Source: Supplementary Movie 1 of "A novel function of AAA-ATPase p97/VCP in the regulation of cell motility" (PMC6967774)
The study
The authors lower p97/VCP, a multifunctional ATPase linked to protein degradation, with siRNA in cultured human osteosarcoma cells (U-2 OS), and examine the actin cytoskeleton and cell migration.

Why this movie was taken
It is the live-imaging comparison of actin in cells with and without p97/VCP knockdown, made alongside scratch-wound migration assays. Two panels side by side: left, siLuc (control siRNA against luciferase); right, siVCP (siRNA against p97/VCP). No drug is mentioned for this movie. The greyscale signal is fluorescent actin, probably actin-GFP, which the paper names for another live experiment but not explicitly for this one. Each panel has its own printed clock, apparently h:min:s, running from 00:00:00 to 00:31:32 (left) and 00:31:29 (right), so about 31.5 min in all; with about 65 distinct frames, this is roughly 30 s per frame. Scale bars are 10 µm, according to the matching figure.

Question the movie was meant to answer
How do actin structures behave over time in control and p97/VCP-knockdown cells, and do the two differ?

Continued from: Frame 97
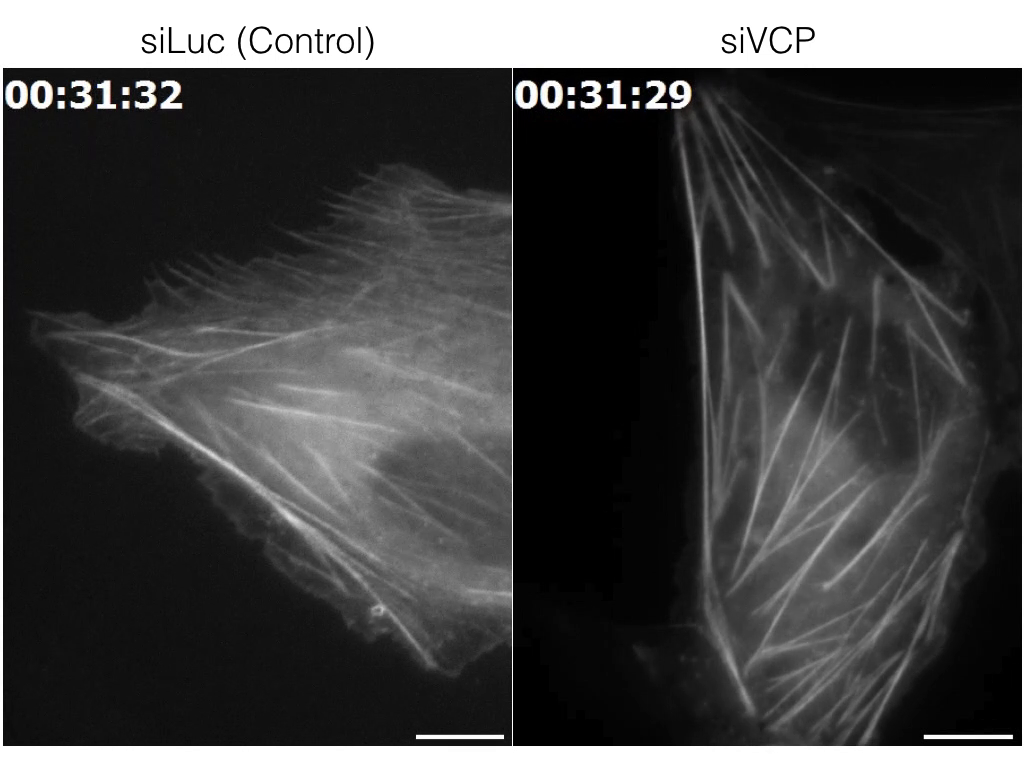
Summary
U-2 OS cells pair a fast-remodelling thin actin edge with slower contractile bundles, which are known from other work to be tensed by myosin II and held by adhesions. In the control, the flank fringes cycled between spikes and rounded lobes. The upper lamella broadened over the first 12 minutes, then formed oblique spikes that were a clear comb by 00:16:32 and denser by 00:24:32. The upper flank cable began to lose its link to the wide end between 00:04:32 and 00:08:32; its middle gathered into one straighter strand by 00:16:32, then faded. Between about 00:22:00 and 00:23:30 the strand from the tip parted from the cable's outer arm, joined a lower branch and sagged. Several short inner fibres under the cable also faded, while the lower flank bundle and the fibres near the nucleus stayed. In the p97/VCP-knockdown cell, most fibres kept their ends and branch points. However, a thin fibre about 12 µm long formed along the neighbour-facing margin by 00:20:29, and one central fibre lost its lower end after 00:24:29, drawing back about 2 µm by 00:28:29. Thin lamella spread and withdrew beside the diagonal bundle and beyond the lower free edge.

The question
The movie answers this partly. Lowered p97/VCP did not abolish edge activity, bundle assembly or bundle detachment, since the knockdown cell shows an example of each. The extent differs: comparing the fibre pattern inside each cell at half a minute and at the end, the correlation is about 0.50 in the control and 0.85 in the knockdown, and about 63% against 94% of the early fibre signal still lies on a fibre. The knockdown cell also has more prominent straight fibres from the start. This fits more stable bundles after knockdown, but each condition shows one cell, differing in shape, neighbours and field of view, and focus and bleaching add to the loss. Filament exchange, migration and knockdown level are not visible, so causation and generality remain open.

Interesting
First, both cells release a bundle end slowly: the control's tip strand (about 00:22:00 to 00:23:30) and the knockdown's central fibre (00:24:29 to 00:28:29). Catastrophic stress-fibre breaks in other cells retract rapidly (PMC3749209), so gradual unlinking is more likely here, though that is a guess. Zyxin, paxillin and myosin II imaging, with laser cutting of matched fibres in both conditions, could test whether p97/VCP changes how often ends let go or how they are repaired.

Second, a compact actin ring beside the control's lower flank bundle appears at about 00:07:00, is brightest near 00:18:00, dims by 00:20:32 without disappearing, and is still distinct at 00:31:32. Holding one site for over 24 minutes favours a podosome-like structure or persistent fold over a single membrane uptake event. I am confident of its continuity, not of its identity. Cortactin, vinculin and dextran uptake would separate these.

Third, lamella withdraws beside the knockdown cell's diagonal bundle (00:18:29 to 00:21:30, and again after 00:24:29) without moving it. The bundle's tension is probably borne at its ends, although the sheet may belong to the neighbour. Membrane labelling in distinct colours, adhesion imaging and bundle cutting, in both conditions, could test this.

